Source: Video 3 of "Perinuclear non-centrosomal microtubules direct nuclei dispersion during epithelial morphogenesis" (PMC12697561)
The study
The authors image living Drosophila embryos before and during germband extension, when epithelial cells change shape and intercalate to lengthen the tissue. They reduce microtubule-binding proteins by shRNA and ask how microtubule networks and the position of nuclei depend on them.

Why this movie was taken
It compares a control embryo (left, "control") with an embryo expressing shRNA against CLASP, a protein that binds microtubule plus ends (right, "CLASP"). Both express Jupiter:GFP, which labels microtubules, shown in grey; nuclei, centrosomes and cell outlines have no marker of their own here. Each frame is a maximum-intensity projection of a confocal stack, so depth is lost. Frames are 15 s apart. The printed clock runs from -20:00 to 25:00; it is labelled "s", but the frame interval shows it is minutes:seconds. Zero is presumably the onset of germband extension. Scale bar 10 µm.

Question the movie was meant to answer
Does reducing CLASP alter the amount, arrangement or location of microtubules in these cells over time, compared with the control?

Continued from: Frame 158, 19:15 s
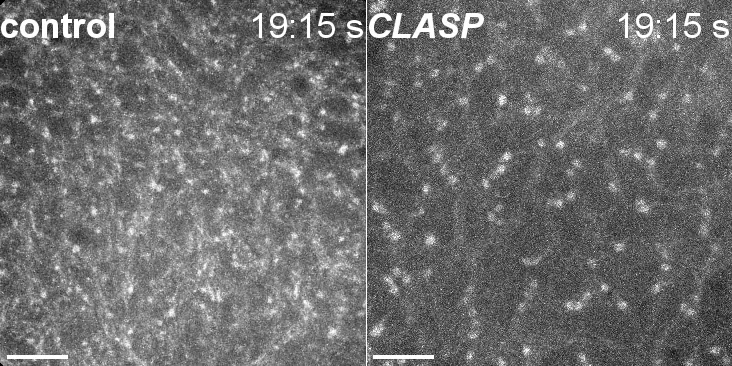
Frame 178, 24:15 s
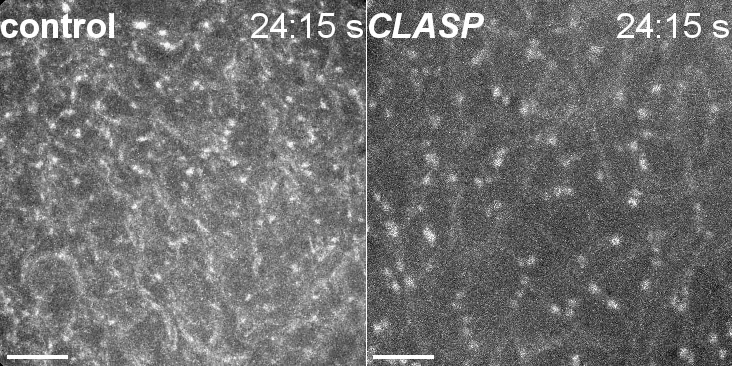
The control cells rebuild longer microtubule arrays as extension continues. The tissue now slides mainly along the edge rows, by about 17 µm in five minutes, still lengthening at about 4% per minute in that direction. Short rods and fine mesh dominate until about 21:00. Over the next three minutes, oblique Jupiter bundles several micrometres long appear across the middle rows, often ending at or passing through bright dots, which are probably centrosomes or crossing bundles. The bundles appear even when the same patch of tissue is followed, so this is not only new cells sliding into the field. That weakens lasting disassembly as the reason for the dots, although cell tilt or depth changes could also re-expose bundles, and stretching may help align them. Near one flank of the edge rows, bundles beside a dark area briefly close into a curved outline about 9 µm wide at 24:15. It could mark a cell rounding up, since mitotic domains begin at about this stage in other work, but no spindle is clear here.

The CLASP-depleted tissue shows neither recovery nor comparable movement. The oblique row contracts into a short group, the curved chain near the edge spreads into separate pairs, and a long faint line fades. These presumed centrosomes still regroup without asters or baskets, so the defect persists almost to the end of the movie.

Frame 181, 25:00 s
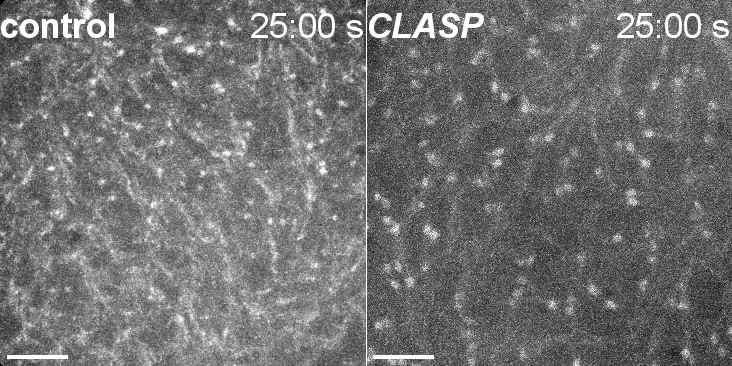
The control cells continue to build long microtubule arrays as the movie ends, while the tissue still slides about 3 µm along the edge rows. Over 45 s, Jupiter bundles several micrometres long sharpen across the middle rows. Beside one dark area, a hazy patch becomes a curved bundle by 24:30, then a straighter one about 7 µm long. Microtubules in other cells grow several micrometres per minute, so polymerisation or bundling could do this, as could a small depth change. The 9-µm curved outline near the flank opens within 15–30 s, leaving an arch and then loose bundles, so my suggestion of a cell rounding for mitosis loses its support.

The CLASP-depleted cells keep their puncta almost in place. Faint long lines remain, a few fanning out in one region. Similar lines have been traceable there for more than ten minutes, so they are not a late regrowth; they may be sparse microtubules or stretched borders, and some polymer may survive. Still no baskets form. Across 45 minutes, the controls repeatedly reshape a dense network and their tissue finally extends, while depleted cells neither assemble such a network nor extend, though this is one embryo of each kind.

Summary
In early Drosophila epithelial cells, apical centrosomes are known to form microtubule baskets around nuclei (PMC6162459), and CLASP normally favours rescue and stability at plus ends. A longer recording of this control embryo shows paired asters at -30:00. At -20:00 new Jupiter rims surround bright central patches, probably centrosomal. By about -15:00 the strongest patches have nearly halved in number while mean signal hardly changes, which fits microtubules leaving centrosomes. By -10:00 many baskets look scale-like, and by -00:15 streaks fill the edge rows. From 00:00 to 05:30 the sheet moves away from those rows without lengthening, then reverses near 07:00. From about 11:00 it flows at 3–4 µm per minute and extends by up to 5% per minute; baskets fade by 19:15 and longer bundles appear by 24:15–25:00. The CLASP-depleted cells hold Jupiter in compact puncta, probably centrosomal, from start to end. These drift at about half a micrometre per minute, regroup, and never build baskets or clear asters.

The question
The movie answers clearly that the arrangement and location of microtubules differ. At -20:00, -10:00 and -00:15, control Jupiter surrounds presumed nuclei or forms long arrays, whereas in CLASP-depleted cells it is confined mainly to puncta with faint lines. The difference persists at 09:00 and 25:00, though control baskets are then much less distinct. Visible polymer is also far sparser after depletion, but the amount is answered only partly: display scaling may differ, both panels lose contrast over time, probably partly by bleaching, and Jupiter reports polymer imperfectly. The defect precedes extension, so its origin is not shown. There is one embryo of each kind, and without nuclear markers nuclear position cannot be judged.

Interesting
First, the control tissue extends but the CLASP-depleted tissue does not: from 15:00 to 25:00 its strain stays below 1% per minute. Lost microtubules could impair extension, but earlier division defects, a different region or mistimed alignment could also explain it. The difference is certain in these embryos; the cause is not. Cell tracking with a membrane marker in several embryos, with CLASP depleted only after cellularisation, would test it.

Second, the depleted field holds about 100 puncta, against roughly 180 centrosomal patches in the control and about 190 puncta in the study's Patronin-depleted embryo at -20:00. Fewer, larger cells after failed divisions would fit, and the chains around wide contours, with at least six puncta on one at -00:15, hint at unequal numbers per cell. Confidence is moderate. Centrosome, membrane and DNA markers, imaged from the syncytial cycles, would test it.

Third, the puncta persist for 45 minutes without clear asters. Centrosomes may nucleate short microtubules that cannot elongate or survive, or Jupiter may accumulate without polymer. EB1 comets with a centrosome marker, plus colcemid treatment, would separate these.

